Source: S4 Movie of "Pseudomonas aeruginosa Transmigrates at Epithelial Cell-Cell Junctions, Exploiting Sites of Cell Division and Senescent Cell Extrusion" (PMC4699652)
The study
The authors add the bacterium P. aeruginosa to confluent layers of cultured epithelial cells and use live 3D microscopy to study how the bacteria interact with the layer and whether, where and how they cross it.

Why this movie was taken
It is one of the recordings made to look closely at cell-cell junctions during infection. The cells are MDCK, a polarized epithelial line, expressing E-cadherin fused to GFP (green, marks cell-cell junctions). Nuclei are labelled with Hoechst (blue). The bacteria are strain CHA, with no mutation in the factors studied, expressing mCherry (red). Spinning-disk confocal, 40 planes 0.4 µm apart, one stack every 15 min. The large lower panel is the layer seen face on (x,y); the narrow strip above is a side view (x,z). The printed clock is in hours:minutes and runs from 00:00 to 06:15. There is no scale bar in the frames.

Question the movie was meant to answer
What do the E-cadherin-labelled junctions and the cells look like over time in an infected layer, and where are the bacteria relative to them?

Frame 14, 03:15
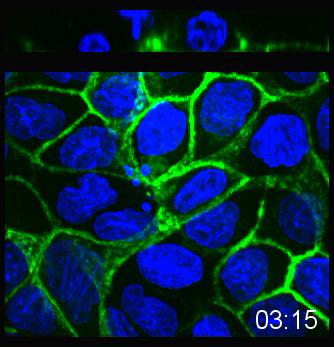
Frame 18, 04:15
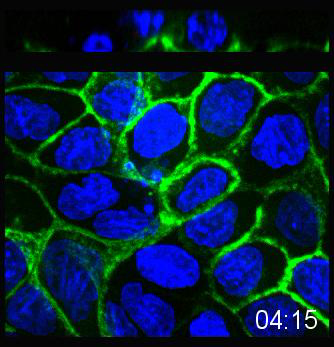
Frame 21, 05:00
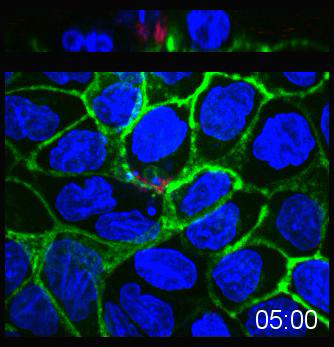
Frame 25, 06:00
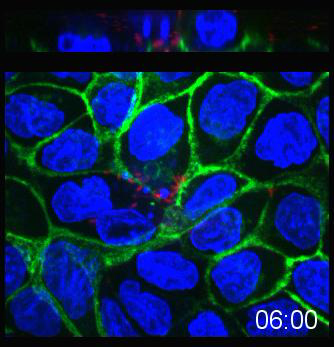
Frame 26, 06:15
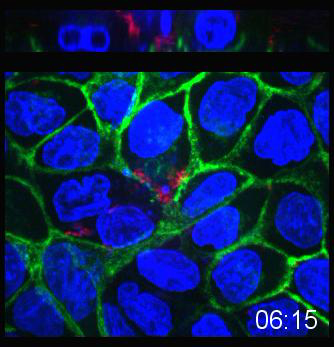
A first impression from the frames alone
Retained apoptotic remains act as the landing and gathering point for bacteria. Seen: mCherry first appears among DNA fragments that had stayed for about two hours, and most of it remains around them while other contacts are nearly free. One round fragment becomes overlapped or coated by mCherry from 05:15. It also shifts toward the elongated cell as the cluster grows. Known: P. aeruginosa can adhere to apoptotic cells and bodies in MDCK layers. Inference: incomplete clearance, more than cell loss itself, may set where the bacteria enter, and bacteria may push or carry debris into the junction.

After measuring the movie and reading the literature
Bacteria gather beneath dying-cell remains, as known
At the one dying-cell site filmed, bacteria first appear just under the remains and then reach the floor of the cell layer, but the movie cannot tell whether the remains attract them or only mark a place where the layer is being rebuilt.

The test this idea needs, bacterial landing at cleared versus debris-retaining sites, cannot be run: there is one extrusion site in one movie. The nearest available test, whether bacteria sit under fragments rather than merely in the same cleft, is not significant. In the first two positive frames 7% of shifted positions do as well, and from frame 23 mCherry is less under the fragments than chance.

What is seen at that one site is nevertheless clear. A cell dies, its nucleus breaks up by 02:30, and DNA remnants stay above the junction that neighbours build beneath it. Two hours later mCherry appears in the notch between remnants and E-cadherin ridge, first as small patches under two fragments, and reaches the floor by 05:15. Face on, 99% of mCherry is within 20 px of the round fragment at 05:00 and 52% at the end, while distant junctions are nearly bare in the imaged plane. Apical landings elsewhere are mostly outside the stack.

The fragment is not visibly coated: mCherry lies mainly at its lower tip. Nor is it clearly carried, because a bacteria-free punctum and a bacteria-free DNA body beside it move nearly as far. Of four remnants, two have clear mCherry nearby, one little and one none; the bare one may lie inside a neighbour.

The cause is untested. For a role of the junction, S3 shows a small group collecting at a division site without remnants. Against a simple pre-existing gap, E-cadherin below the remnants had thickened and was still bright when bacteria arrived, then fell; part of that fall is confounded because the side-view section was moved. So the remains could be a first foothold, or bacteria may use a gap outside this section. The late arrival needs no ripening of debris, since bacteria are scarce everywhere before then.

The source paper shows this same site as Fig 2H and reports entry at extrusion sites, with bacteria visibly under DNA columns that the text does not discuss. It also reports that apical aggregates never triggered transmigration. Capasso et al. reported that P. aeruginosa binds extruded apoptotic cells in MDCK and speculated that transmigration or clearance could follow. Both halves are published. Only the causal link between uncleared remains and the entry point is left, and one event cannot establish it. Comparing cleared and retained sites over many events would.

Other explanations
1) Adhesion to the retained remains is the capture step that sets entry (about 25%). For: the first patches are under two fragments; E-cadherin below looked closed at arrival; P. aeruginosa binds extruded apoptotic cells in MDCK (PMC5158079). Against: alignment not significant and lost from frame 23 on; 1 of 4 remnants bare and 1 nearly bare (the bare one may be inside a neighbour and unreachable); no coat; no phosphatidylserine label or debris-free control. 
2) Bacteria carry debris, as the main cause of the shift (about 5%). For: timing matches cluster growth, 5 px excess. Against: mCherry-free landmarks move nearly as far and return. 
3) Projection artefact only (about 5%). Against: the x,z view also shows mCherry at the fragment tips. 
Timing, compatible with all: the two-hour wait need not be ripening of debris. No x,y mCherry anywhere before frame 20, S3 mCherry first at 04:45-05:00, and Fig 1C shows basal bacteria only from about 4 h.

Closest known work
PMC5158079 (opened by passages): P. aeruginosa attaches almost exclusively to extruded apoptotic cells or bodies at multicellular junctions in MDCK. Same organism, cell line and dead-cell association. Differs: efferocytosis follows, transmigration was not seen, and its authors only speculate that bacteria at such sites may transmigrate or be eliminated. PMC4699652 (source, opened): entry at extrusion sites. What is left as new is only the untested causal link between uncleared remains and the entry point. Not opened, abstract openings only: PMC4223071, PMC2869327 (Listeria at extrusion junctions), PMC4816407 (wounded cells).

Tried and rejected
Coating: rejected as worded. Debris transport: mostly rejected by landmark tracking. Fragment-specific alignment: column-shift test not significant, 7% at best. Pre-existing E-cadherin gap under the remnants: not seen in this section at arrival, so my first draft's claim was narrowed. Loss of the fragment column at frame 21: moved section. Counting swimmers in the x,z medium: little usable signal before frame 24. S1 and S6 as replicates: no DNA label.

